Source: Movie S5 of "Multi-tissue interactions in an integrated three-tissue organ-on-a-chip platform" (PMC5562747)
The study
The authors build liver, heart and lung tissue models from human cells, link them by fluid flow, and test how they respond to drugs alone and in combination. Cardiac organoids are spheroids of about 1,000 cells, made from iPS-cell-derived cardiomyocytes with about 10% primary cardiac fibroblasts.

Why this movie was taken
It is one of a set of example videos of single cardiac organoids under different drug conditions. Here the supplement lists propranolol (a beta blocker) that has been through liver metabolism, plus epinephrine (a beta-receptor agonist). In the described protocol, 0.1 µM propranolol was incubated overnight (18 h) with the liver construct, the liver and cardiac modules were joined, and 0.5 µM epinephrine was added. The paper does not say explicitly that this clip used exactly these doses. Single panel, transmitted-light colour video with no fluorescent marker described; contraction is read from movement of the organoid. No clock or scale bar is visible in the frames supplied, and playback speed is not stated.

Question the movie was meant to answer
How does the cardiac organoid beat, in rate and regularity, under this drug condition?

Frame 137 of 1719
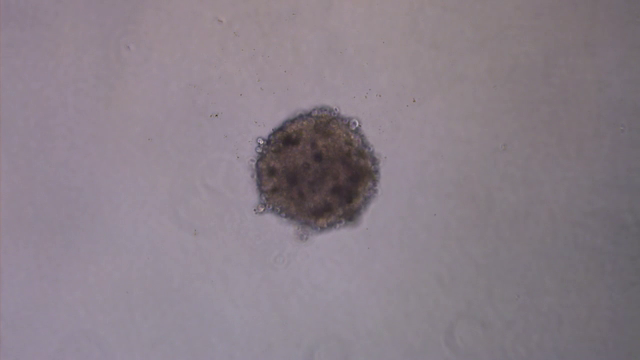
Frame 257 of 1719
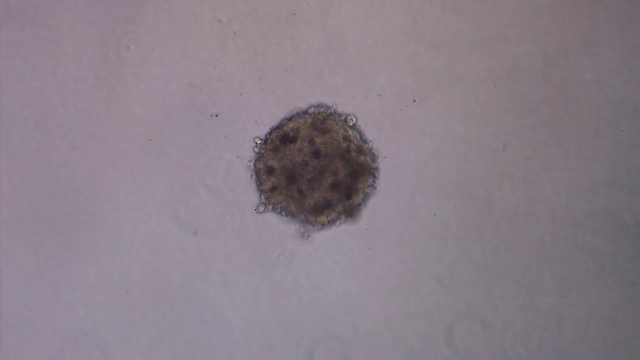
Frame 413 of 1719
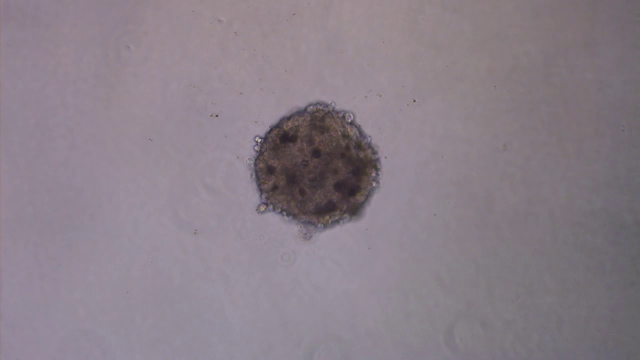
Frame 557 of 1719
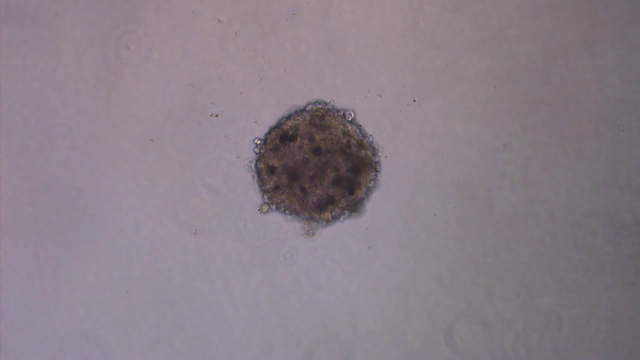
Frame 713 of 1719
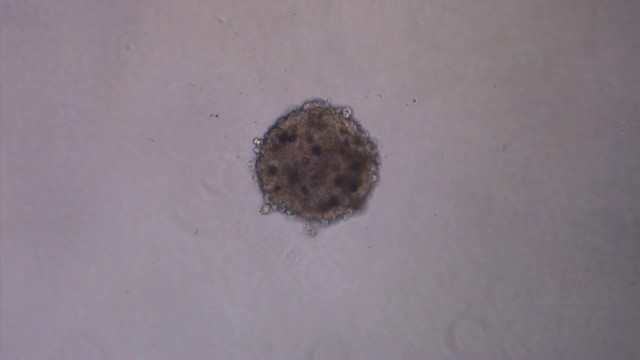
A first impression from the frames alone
The organoid broadens and its interior transmits more light at each contraction. The notes record an outline area gain of about 3% at each beat, and the summary about 3% more transmitted light inside while the medium does not brighten. A ball of shortening myocytes might be expected to narrow in view. Because volume changes little during contraction, flattening along the viewing direction would explain both signs, and would imply that shortening is not equal in all directions. That could reflect myocyte alignment along the vertical axis, a stiffer side, or contact with the dish. Tilt and focus change remain possible.

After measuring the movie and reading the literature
Heart organoid looks bigger at each beat
In all 17 beats measured, this ball of heart cells briefly looks about 2.7% larger from below or above, and two of three other filmed organoids do the same more weakly, but one viewing direction cannot show whether the ball flattens, bulges on one side or rolls slightly.

What decides the cause cannot be run: there is no side view, volume recording or refocusing control. The one available test of simple thinning came out against it, because light gain does not follow local stretch (correlation 0.16). The cause is therefore untested.

What is seen is firm. A ball of shortening heart cells might be expected to shrink in view when it contracts. This one grows. In 17 of 17 beats its outline gains 2.5-2.8% at every cut-off and returns within about 18 file frames. The abrupt rise, slower fall and long still rest mark the large state as contraction, though no calcium signal proves it. Interior light rises 1.7%, not 3%, in 16 of 17 beats while the medium stays flat to 0.06%. Right, lower-right and bottom edges move out 1.5-2.75 pixels; the left hardly moves.

The change is not only at the edge. Interior texture stretches in both in-plane directions, +1.0% and +3.5%, mostly in the lower half. The method read a synthetic 3.0% enlargement as 3.1% and rest against rest as 0.07%. Summed optical density rises about 1% against 2.7% for area, so material is mostly redistributed rather than magnified.

The reader's flattening along the viewing axis is one way to do this, if volume is nearly constant. Uniform flattening fits poorly: the lower right stretches 5.0% with 0.85% more light, the upper left 2.2% with 2.0%. Sharpness also rises about 8%, so axial motion or focus contributes. I prefer uneven contraction with a weaker region bulging (about 45%), with slight rolling the main rival (about 30%).

Other organoids both support and limit this. Area grows in 22 of 22 beats in S3 and 12 of 12 in S4, but not in baseline S1, whose interior shrinks 1.5% while brightening 0.24%. Two-way stretch appears in none of the three; S3 stretches in one direction and S4's interior hardly at all, so tilt may suffice there. One organoid per condition allows no drug claim.

The source paper scores beat rate from moving pixels and loses the sign; I saw Fig. 3 and passages of text and supplement, not the supplementary figure pages. The nearest study, of compressed spheroids (PMC8313529), infers height recovery at contraction, hence area loss. Multi-angle imaging (PMC10643565) already shows contraction depends on depth and orientation. What is left as new is the sign of the area change in 3 of 4 organoids. I found no report of it in open papers, read mostly in passages. The practical point is modest: a top-view area score can have the opposite sign.

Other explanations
1. Small rolling or tilt of a non-spherical organoid, about 30%. FOR: swirl-like flow at the right edge, one-sided motion, blurred lower-right lip, slow drift; S3's stretch is nearly one-directional and S4 has none inside, which tilt could give. AGAINST: two-way stretch in the main movie.
2. Focus change, about 15% as the main cause. FOR: interior sharpness rises about 8% at peak here and 2% in S3, so some axial motion is likely and may explain part of the light gain. AGAINST: area gain nearly independent of cut-off; tracked blobs separate by pixels.
3. Magnification by moving toward the lens, about 3%. AGAINST: asymmetry, and summed optical density rises less than area.
4. Exposure, compression or lamp artefact, about 2%. AGAINST: background flat to 0.06%; keyframe rhythm separate.
5. The large state is relaxation, about 5%. AGAINST: abrupt onset, slower return, long still rest in the small state; no calcium or voltage signal to prove it.

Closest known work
Nearest: PMC8313529 (opened, passages), human iPSC-cardiomyocyte/fibroblast spheroids squeezed between plates; treated as volume-preserving ellipsoids with height inverse to projected area. Same: projected area of beating spheroids read from a top view. Differs: there contraction restores height, so area shrinks, and the authors say spheroids do not stretch themselves spontaneously. Left as new: projected area growing at contraction in 3 of 4 uncompressed organoids.
PMC10643565 (opened, passages): multifocal, multi-angle imaging of cardiomyocyte clusters in gel; contraction magnitude varies with depth and orientation, and 2D reading can mislead. This is the known kind to which the finding belongs; no outline growth seen in passages read.
PMC6622471 (opened, passages): organoid contraction scored as fractional area change; cites 2-3% area change in a 2D patch; sign not given in passages read.
PMC11587612 (opened, passages): spheroid fractional shortening from contracted and relaxed diameters, 3.7% in controls.
PMC5618030 (opened, passages): same moving-pixel method.
PMC7033479 (opened, passages): motion analysis over the whole image, no signed area seen.
PMC12079401 (opened, passages): beat frequency from pixel change.

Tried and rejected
First segmentation of the other movies failed (S3 drifted to shading, S4 empty) and was discarded; redone with local background. Simple uniform thinning was tested and came out against. The reader's 3% light gain and upper-right site were not upheld. S1 area at cut-off 0.90 probably includes debris and halo, so its interior strain is preferred. The S3 map in a check cuts off the organoid's top; of that panel I use only the S3 sharpness and correlation values, as weak support. Cannot be run here: side view, volume imaging, sarcomere or fibroblast maps, refocusing control, calcium trace. Drug effect not testable: one organoid per condition.

